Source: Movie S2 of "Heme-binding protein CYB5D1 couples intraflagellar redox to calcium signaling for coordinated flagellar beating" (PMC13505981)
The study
The authors use the two-flagellated green alga Chlamydomonas reinhardtii to ask how the axonemal protein CYB5D1, flagellar redox state and calcium relate to the coordination of flagellar beating.

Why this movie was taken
It is part of a test of where flagellar calcium comes from. Cells are immobilized in 1% agarose chambers and treated with 1 mM EGTA, which chelates extracellular free calcium to about 150 nM. Three panels, labelled in the frames: left, CC125 (wild type); middle, cyb5d1 (null mutant); right, D58G (cyb5d1 expressing CYB5D1 with the D58G point mutation). All express the calcium sensor MatryoshCaMP6s anchored along the flagellar axoneme by a Kelch domain. Green is presumably its GCaMP6s signal (brighter when calcium rises); the caption does not name the channel. The signal over the cell body is not explained. Caption says confocal; the text says STED microscope. The printed clock runs from 0 to 26.3 s, about 0.33 s per frame. White scale bars, length not given.

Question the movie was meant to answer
With extracellular calcium chelated, how does the flagellar calcium signal behave over time in each strain?

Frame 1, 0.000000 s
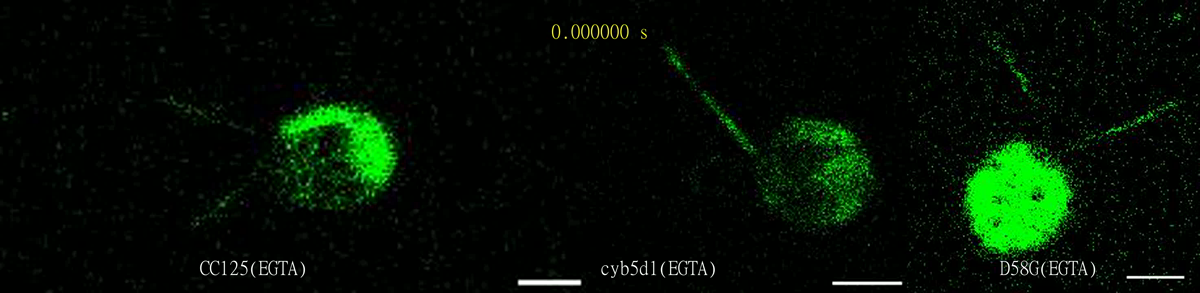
Each Chlamydomonas cell swims with two flagella, cis and trans, whose dyneins slide the doublet microtubules of the axoneme to make them bend. From other work, submicromolar calcium shifts the balance between the two flagella, while larger rises, fed by channels in the flagellar membrane, change the waveform. Here a Kelch domain tethers the sensor to the axoneme, so its signal should report calcium close to the beating machinery. With EGTA holding outside calcium near 150 nM, the usual steep inward gradient is largely gone. Flagellar calcium rises that persist would point toward a supply from inside the cell, though residual entry would remain possible.

At the start, the wild type has weak sensor signal along both flagella, so any calcium there is low or little sensor is in focus. The cyb5d1 cell has one flagellum lit almost continuously from base to tip; its partner is not clearly visible and may be out of focus, dim or missing. In D58G both flagella carry patchy signal. Its saturated cell body and noisy background suggest different detection settings or expression, so brightness cannot rank the strains. The wild-type cell-body crescent resembles the cup-shaped chloroplast and may be partly autofluorescence. One frame cannot separate steady calcium from a passing rise.

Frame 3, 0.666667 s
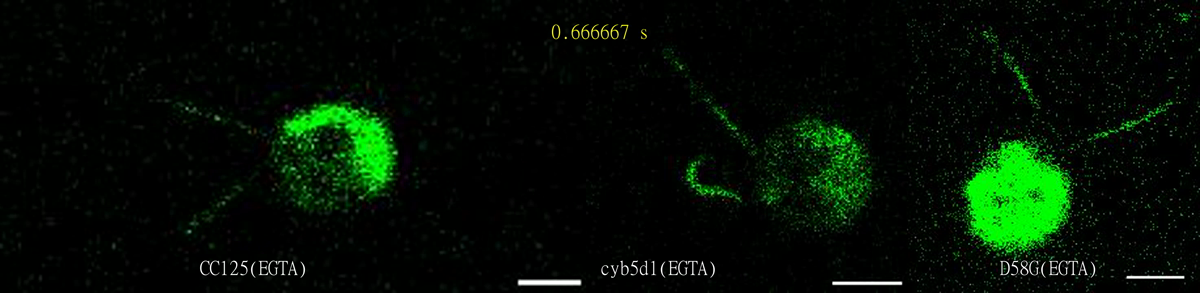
The two flagella of the cyb5d1 cell now behave differently: one is losing sensor signal while its partner gains it. The straight flagellum has lost roughly half of its signal over two thirds of a second, a pace that calcium leaving GCaMP6s could set. The partner lights up between two successive frames along a sharply hooked shaft, so it was not missing, and a faint arc in the same place earlier suggests it was already there and bent. Only one arm and the bend are bright so far. The cell-body signal changes much less, arguing against a general change in detection.

If this is calcium, each axoneme is probably regulated as a separate compartment, as reported for Chlamydomonas flagella in other work (PMC3555763, PMC9891718). A rise with outside calcium chelated would fit supply from inside, though residual entry is not excluded. A bent flagellum moving into the thin optical section would look similar, and without a reference signal the two cannot be separated.

Wild-type and D58G flagella keep their weak, patchy signal in both members of the pair, varying no more than noise.

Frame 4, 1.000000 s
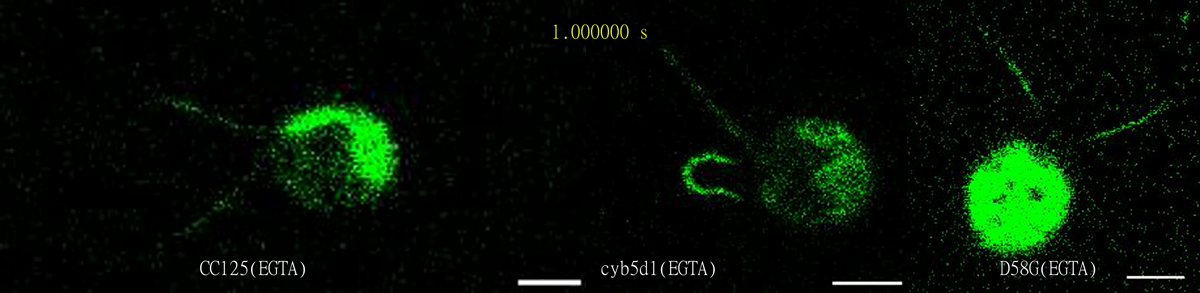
In cyb5d1 the sensor signal now fills the whole bent flagellum. One arm and the bend were already lit, and the other arm, dark a third of a second ago, joins them. The loop keeps its place, so little in-plane bending accompanied the gain. The newly lit arm ends nearer the base of the straight flagellum, so it is probably the proximal half. That order need not mean a tip-to-base calcium wave: the image is built line by line, so a rise along the whole axoneme that began partway through the previous scan would also light only the part scanned afterwards.

The calcium could come from inside the cell or through residual entry, but a slight tilt of the proximal half into the optical section would look the same. The straight partner keeps fading, now most near its base, so the two axonemes diverge more.

Wild-type and D58G flagella show no change beyond noise.

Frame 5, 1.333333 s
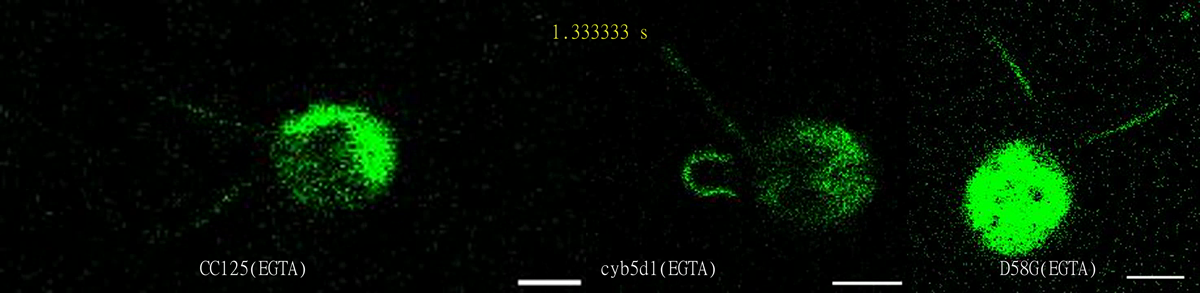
The bent cyb5d1 flagellum now holds its state. The whole hook remains lit, a little weaker, and keeps almost the same shape, while the straight partner goes on fading gradually. Free Chlamydomonas flagella beat about 50 times a second, so a hook this sharp and repeatable suggests that the flagellum is quiescent or held by the agarose, rather than beating freely.

Persistence over a third of a second need not mean that calcium is still being supplied. In other work, GCaMP6s releases calcium slowly, with a half-time of roughly half a second or more, so the sensor can outlast a brief rise. The straight flagellum's loss since the start follows a similar course, with a half-time of about 0.7 s, so it fits the tail of a calcium rise that began before the recording and needs no movement out of the optical section.

Wild-type flagella remain weak and patchy, and the D58G pair stays lit with only slight shifts. The wild-type cell-body crescent is also essentially unchanged, so neither strain shows a clear calcium event.

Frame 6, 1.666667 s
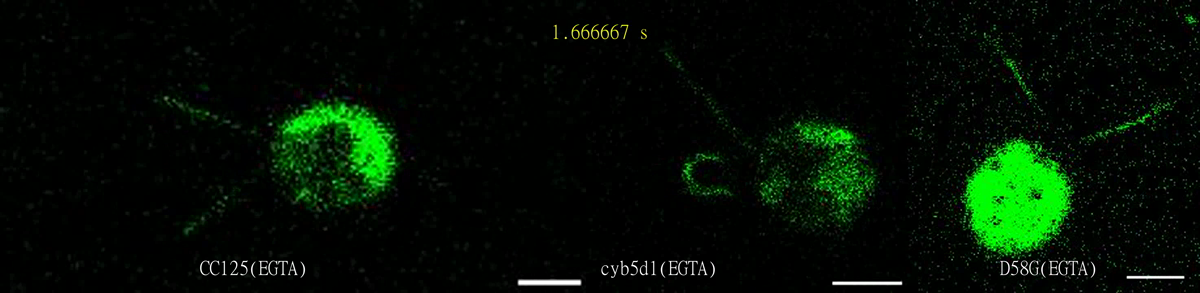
In cyb5d1 the hooked flagellum now begins to lose its sensor signal along its whole length, while holding nearly the same loop. Partial fading over a third of a second fits calcium slowly leaving GCaMP6s, so any rise in this axoneme has probably passed its peak. The cell-body signal also rearranges, concentrating in a patch at one edge as the neighbouring shoulder dims, with little change in total. The body could therefore have shifted slightly in depth, which keeps open a contribution from optical sectioning. The straight flagellum continues its slow decay, so both axonemes are now falling together.

The wild-type pair keeps its weak, patchy signal. Individual stretches of each flagellum look brighter or dimmer than before, but the signal along each whole shaft stays within its usual frame-to-frame scatter, so there is no sign of a shared calcium rise. The wild-type cell body is almost unchanged.

D58G keeps both flagella lit, with no clear calcium event.

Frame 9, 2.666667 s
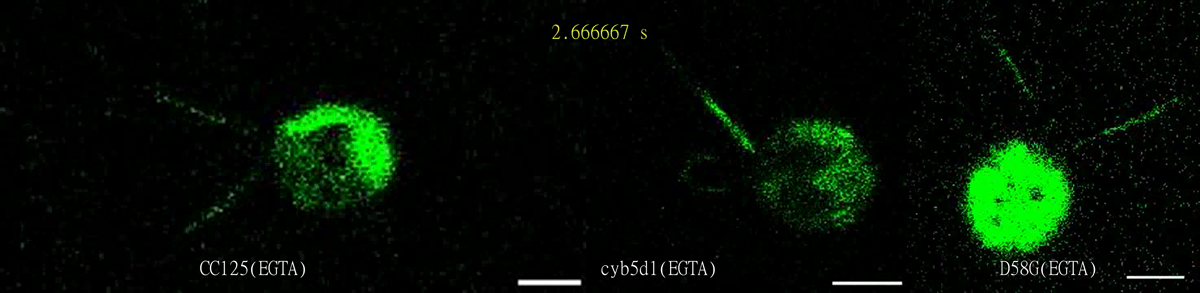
The cyb5d1 cell reverses its flagellar asymmetry. The straight flagellum stays faint until 2.33 s, then its proximal half lights up within one frame, while the hook fades progressively over the whole second. A fast rise and slow fall fit GCaMP6s binding calcium quickly and releasing it slowly, so this could be a new calcium transient in one axoneme as the other's decays.

The straight shaft keeps its position and was faintly visible beforehand, which weakens, without excluding, movement into the optical section. The bright segment reaches the base while the outer half stays dim, which fits calcium supplied near the cell body and starting to spread tipward. However, the edge between the two halves is abrupt, as expected if the scan passes the tip first and the whole flagellum rises during that scan. In the hook's earlier onset it was the probably distal arm that lit first, so base-first spread is not a shared rule. Residual entry also remains possible.

Wild-type and D58G pairs only flicker, with no clear event.

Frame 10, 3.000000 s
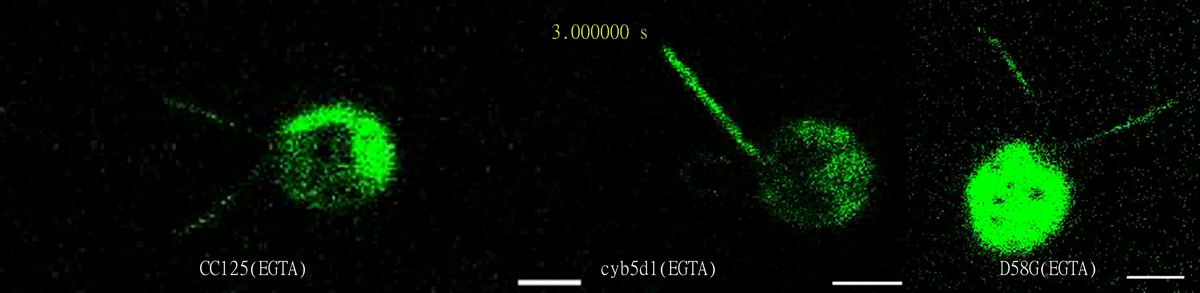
In cyb5d1, the straight flagellum completes its gain: the outer half, still dim a third of a second ago, now joins the proximal half, and sensor signal runs from base to tip. The shaft barely moves while the hooked partner fades almost to background, so the asymmetry has fully reversed. If this is calcium, it fits a base-to-tip spread, which free calcium could probably cover in this time. However, the outer half is, if anything, slightly brighter than the inner one, with no base-to-tip gradient, so a sudden rise along the whole flagellum caught mid-scan last frame fits at least as well.

Flagella have no known internal membrane store, so supply through the base from the cell body, or residual entry across the flagellar membrane, is likelier than release along the shaft. A negative membrane potential can still draw calcium in at about 150 nM outside.

The body crescent also becomes more diffuse, so a focus shift may contribute. Wild-type and D58G pairs show no clear event.

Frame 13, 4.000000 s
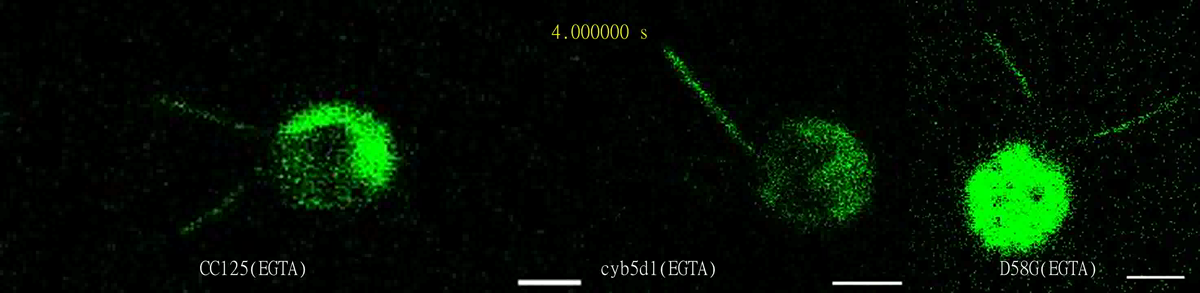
In cyb5d1, the straight flagellum's rise now decays. Sensor signal weakens stepwise over the whole second while the shaft barely moves. Having filled within about two frames and faded over at least three, it repeats the fast-rise, slow-fall shape that the hooked partner showed. That fits a calcium transient read through GCaMP6s, although the sensor's slow release probably sets much of the decay, so calcium itself may have fallen sooner.

The segment near the base dims most by 4.0 s and the outer shaft stays brighter. Calcium draining into the cell body, which can buffer and pump it, could do this, but so could the base tilting slightly out of the optical section. The body signal redistributes a little without a matching loss, so bleaching is an unlikely main cause.

The hook stays near background, so the partner does not light up as this flagellum fades: the two axonemes do not simply trade calcium. Wild-type and D58G pairs only flicker.

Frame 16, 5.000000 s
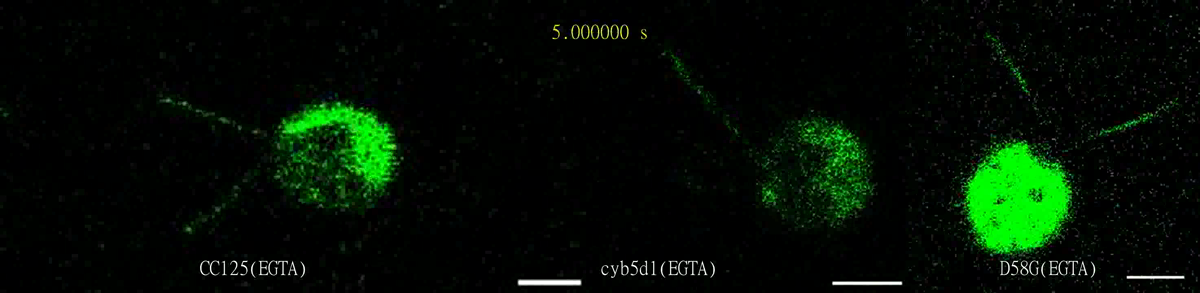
In cyb5d1, the straight flagellum loses most of its sensor signal. It falls at each step from 4.0 to 5.0 s, leaving a faint trace along the shaft that is about a sixth of the level at 3.0 s, so it is still decaying. The half-time is about 0.6 s, close to GCaMP6s's own release of calcium, so calcium need not have stayed high for long. The half near the base keeps fading slightly faster than the outer half. Calcium draining into the cell body could do this, but the difference is small and a slightly tilted base remains possible.

The flagellum stays straight as the signal rises and falls, so this rise does not visibly set its posture, perhaps because agarose restrains it. Its partner stays dark, so neither axoneme is receiving a fresh rise. A spot brightens at the flagellar side of the body, too briefly to interpret.

Wild-type and D58G flagella only flicker.

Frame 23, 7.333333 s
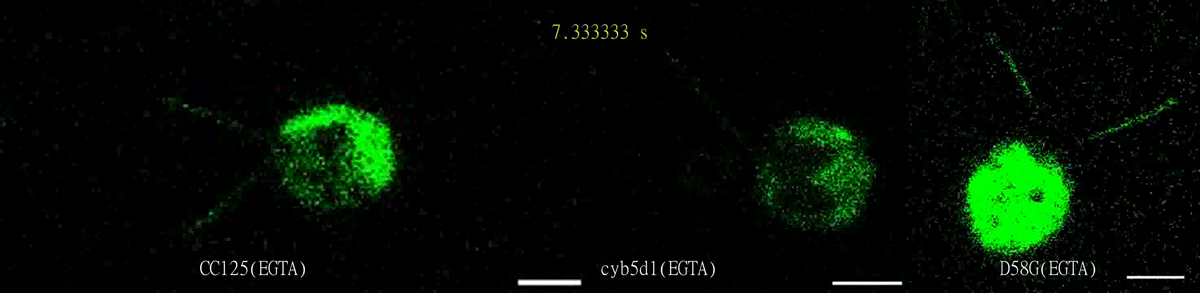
Both axonemes of the cyb5d1 cell are now in a quiet phase, with no new rise for more than 2 s. The straight flagellum keeps losing sensor signal until only a broken trace remains from about 6.7 s, and the hook stays a barely visible loop. The straight flagellum's tail reaches about 3.5 s after the peak, which still fits GCaMP6s emptying over several half-times, although calcium itself may also have cleared slowly.

If these signals are calcium, this axoneme alternates brief rises with a low baseline, so the supply is episodic rather than a steady leak. The body signal becomes patchier as the spot on its flagellar side fades, so a slow focus drift may contribute to the final dimming.

Wild-type and D58G pairs keep a weak, flickering signal without clear transients, and the wild-type body crescent is stable. With one cell per strain, this contrast is only suggestive.

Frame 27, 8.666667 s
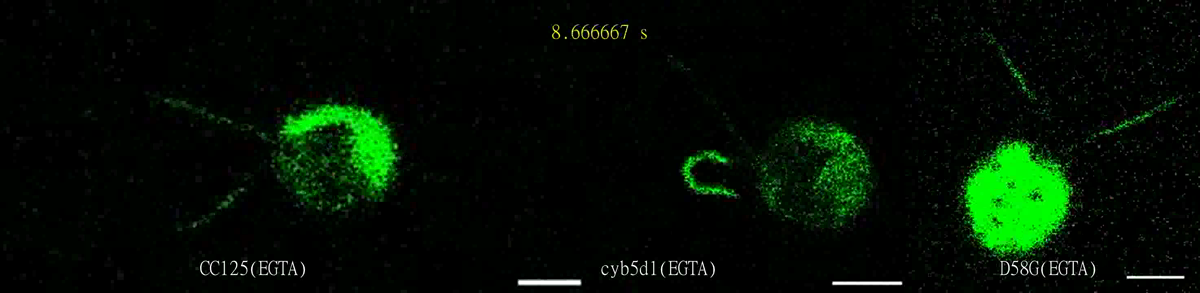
The hooked cyb5d1 flagellum fires again, ending the quiet phase: a faint trace appears along its bend and one arm at 8.33 s, and by 8.67 s the whole hook is bright, while its straight partner stays dim. If this is calcium, the same axoneme has risen twice about 8 s apart, so EGTA has not exhausted its supply, though residual entry remains possible. A rise confined to one flagellum suggests local control, perhaps at its base or membrane, rather than calcium flooding both from the body.

The hook returns with nearly its earlier place and shape and the body barely changes, which weakens a focus explanation. The arm that lit first at 0.67 s leads again. A near-simultaneous rise, scanned from the straight flagellum's tip toward its base, could explain this order and that flagellum's base-first onset, so neither establishes a travelling calcium wave.

Wild-type and D58G flagella only flicker.

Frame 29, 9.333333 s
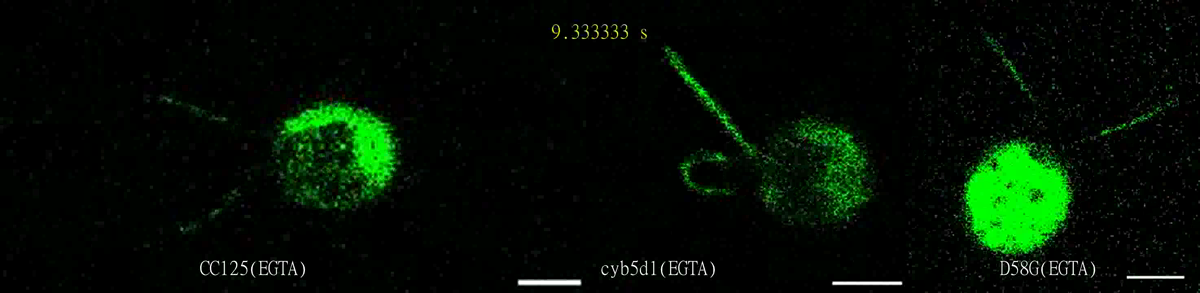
In cyb5d1, the straight flagellum fires while its hooked partner is still decaying, so within about 1 s each axoneme has had its own rise. The straight one lights near its base at 9.0 s and along its full length by 9.33 s, barely moving, while the hook fades over both steps. The order, hook first, matches the opening sequence, but the lag is now well under 1 s instead of about 2 s. If this is calcium, a fixed-delay relay between flagella is unlikely; independent triggers or a loosely shared one, perhaps in the cell body, are possible.

The second straight-flagellum event, about 6 s after its first, again reaches full brightness within two frames, so its supply also survives EGTA, though residual entry remains possible. Its base-first onset repeats, with a shorter lit segment, but could still reflect scan order.

Wild-type and D58G flagella only flicker, so neither shows comparable events.

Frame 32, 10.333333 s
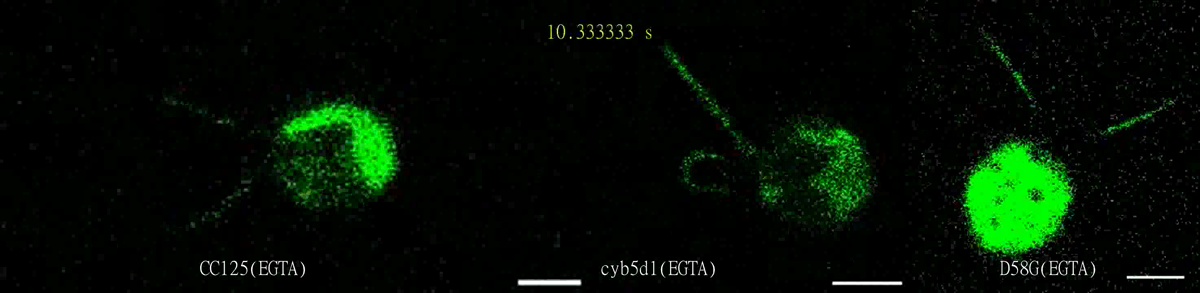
In cyb5d1, both axonemes now come down from their rises together. From 9.33 to 10.33 s the straight flagellum loses sensor signal at each step while barely moving, and the hook, which peaked earlier, thins to a faint outline. If this is calcium, neither flagellum receives a fresh rise. The parallel fading need not mean coupling, because slow release by GCaMP6s would give both a similar tail.

The straight shaft is again weakest near its base about 1 s after its peak, as at 4.0 s. This repeat keeps open a slight drainage into the cell body, though a slightly tilted base remains possible.

A compact spot brightens at the flagellar side of the body by 10.33 s, probably the same site as at 5.0 s. Both appearances come during this flagellum's decay, but two cases cannot separate local calcium from a body structure moving into focus.

Wild-type and D58G flagella only flicker.

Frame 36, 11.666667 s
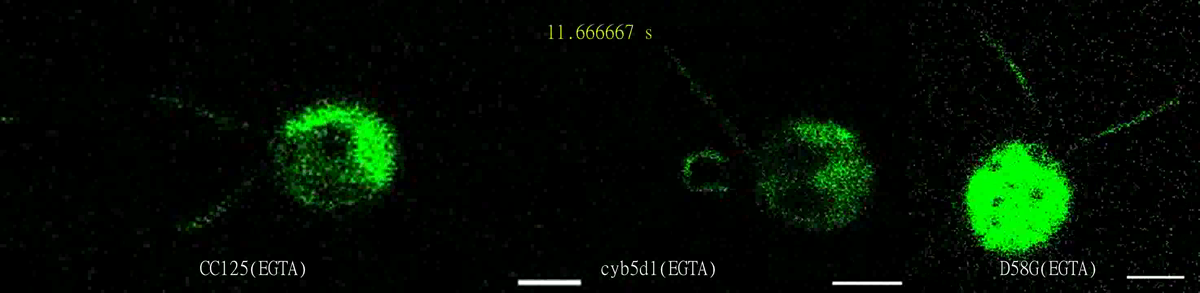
In cyb5d1, the hooked flagellum appears to start a third rise while its straight partner completes its decay. The hook thins to its faintest outline at 11.33 s, then both arms and the bend brighten together by 11.67 s with the loop almost unmoved. The gain is modest and so far rests on one frame. If this is calcium, the gaps between this flagellum's rises, about 8 s and then 3 s, are irregular, favouring sporadic triggering over a fixed-period pacemaker. The near-simultaneous onset along the hook again gives no sign of a travelling wave.

The straight flagellum fades to a broken trace over about 2 s from its peak. Its near-base half is visible again at 11.0 s and over the whole decay fades only marginally faster than the outer half, so drainage into the cell body remains weakly supported.

The spot on the flagellar side of the body fades before the hook brightens, and the body shows no matching surge, though its signal may not report calcium.

Wild-type and D58G flagella only flicker.

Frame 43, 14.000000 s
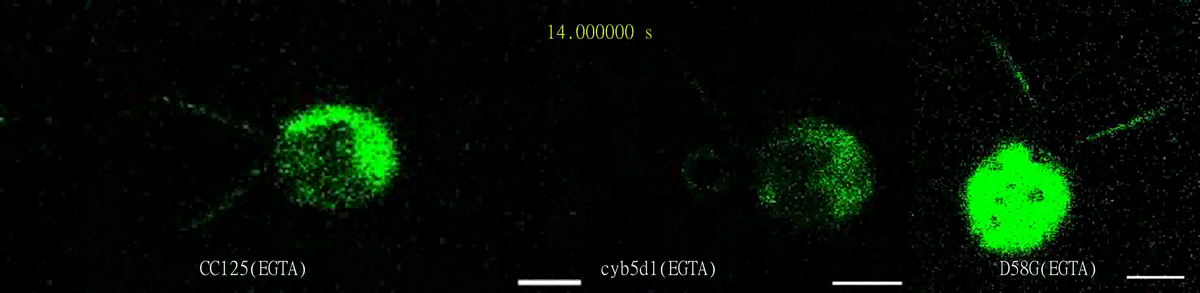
In cyb5d1, the hooked flagellum completes its third rise, which I had left provisional, and then decays without its straight partner firing. Sensor signal is strong along both arms and the bend at 12.0 and 12.33 s, then falls to a barely visible loop by 14.0 s. The loop hardly moves, and a fade of nearly 2 s again fits GCaMP6s slowly releasing calcium. The straight flagellum, after at most a slight flicker at 12.0 s, dwindles to a broken trace. If this is calcium, a rise in the hook does not oblige the partner to follow, which favours independent triggering over the hook-first sequence seen twice before. Three rises in one axoneme under EGTA fit a replenished internal supply, with residual entry still possible.

Both arms and the bend fade at about the same rate, so calcium clearance shows no clear direction along this axoneme. The body spot returns at 14.0 s, now late in the hook's decay, so its apparent link to the straight flagellum weakens.

Wild-type and D58G flagella only flicker.

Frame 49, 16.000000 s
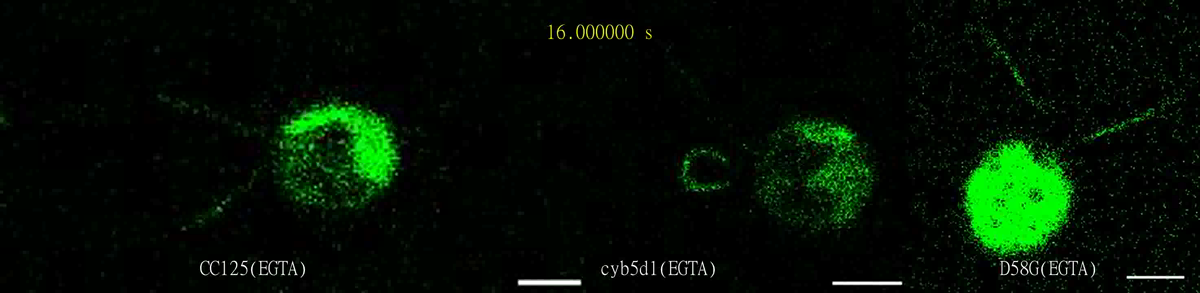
In cyb5d1, the hooked flagellum fires a fourth time, again without a clear rise in its straight partner. The hook is almost invisible at 15.0 s, then both arms and the bend are bright by 15.33 s. It stays bright at 15.67 s and is fading by 16.0 s, its loop nearly unmoved. If this is calcium, the flagellum fills within one frame along its whole length, so the lead by one arm in earlier rises is probably not a fixed propagation direction. This onset comes about 3.7 s after the third, close to the previous gap, so firing may have become more regular since the long quiet phase. Repeated recovery under EGTA still fits internal supply, though residual entry remains possible.

The body signal concentrates along one edge at 15.0 s, just before the hook lights, so a small focus shift could contribute. The body spot comes and goes before and during the rise, so it has no consistent link to firing.

Wild-type and D58G flagella only flicker.

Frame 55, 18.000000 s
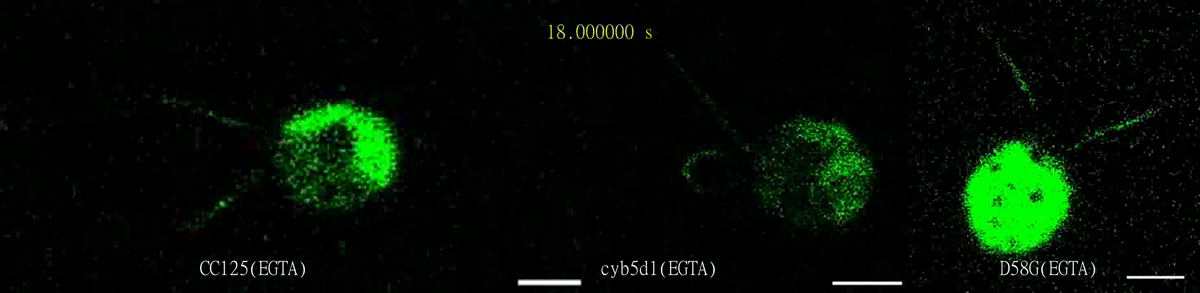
In cyb5d1, the hooked flagellum's fourth rise decays, while its straight partner recovers a weak sensor signal without clearly firing. The hook fades over about 2 s, much like its earlier decays, which fits GCaMP6s slowly releasing calcium. By 18.0 s the probably proximal arm and the bend outlast the other arm, but the third decay was nearly even, so this does not support a fixed direction of clearance.

The straight flagellum is almost invisible at 16.0 s, shows traces from 16.67 s, and by 17.33 to 18.0 s forms a faint line reaching the base. This gain is slower and much weaker than its two earlier rises, so it could be a small calcium increase from inside the cell, or through residual entry. However, the body signal also loses its bright patch along one edge, making a slight focus shift at least as likely.

Wild-type and D58G flagella only flicker, and the wild-type crescent is stable.

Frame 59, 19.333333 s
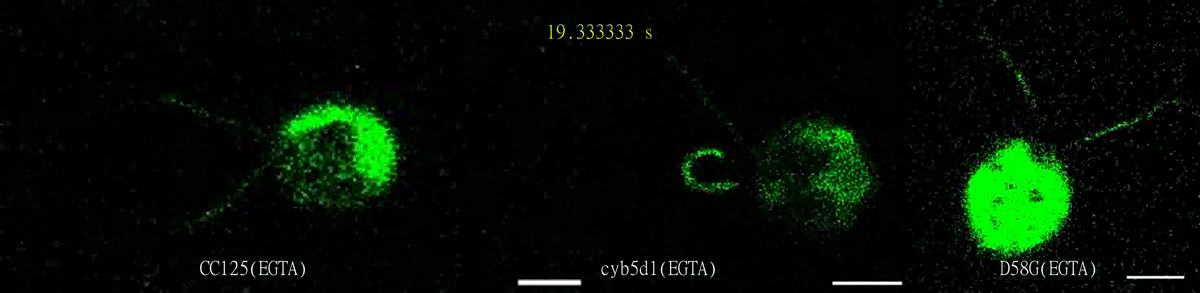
In cyb5d1, the hooked flagellum fires a fifth time while its straight partner stays faint. The hook's fourth decay runs down to a barely visible loop at 18.33 to 19.0 s, then both arms and the bend are bright by 19.33 s in nearly the same place. If this is calcium, it again rises along the whole axoneme within one frame. The last three gaps are about 3.3, 3.7 and 4 s, so after the long quiet phase this flagellum fires at fairly even intervals. That could reflect a recovery or refilling time after each rise, though three gaps cannot establish a rhythm. Supply from inside the cell still fits, with residual entry possible.

The straight flagellum's weak gain at 18.0 s does not grow and now looks like flicker. The body spot reappears about 1 s before the hook lights and is already weaker and more diffuse by the time it does; its earlier timing varied too, so it is not a convincing trigger.

Wild-type and D58G flagella only flicker.

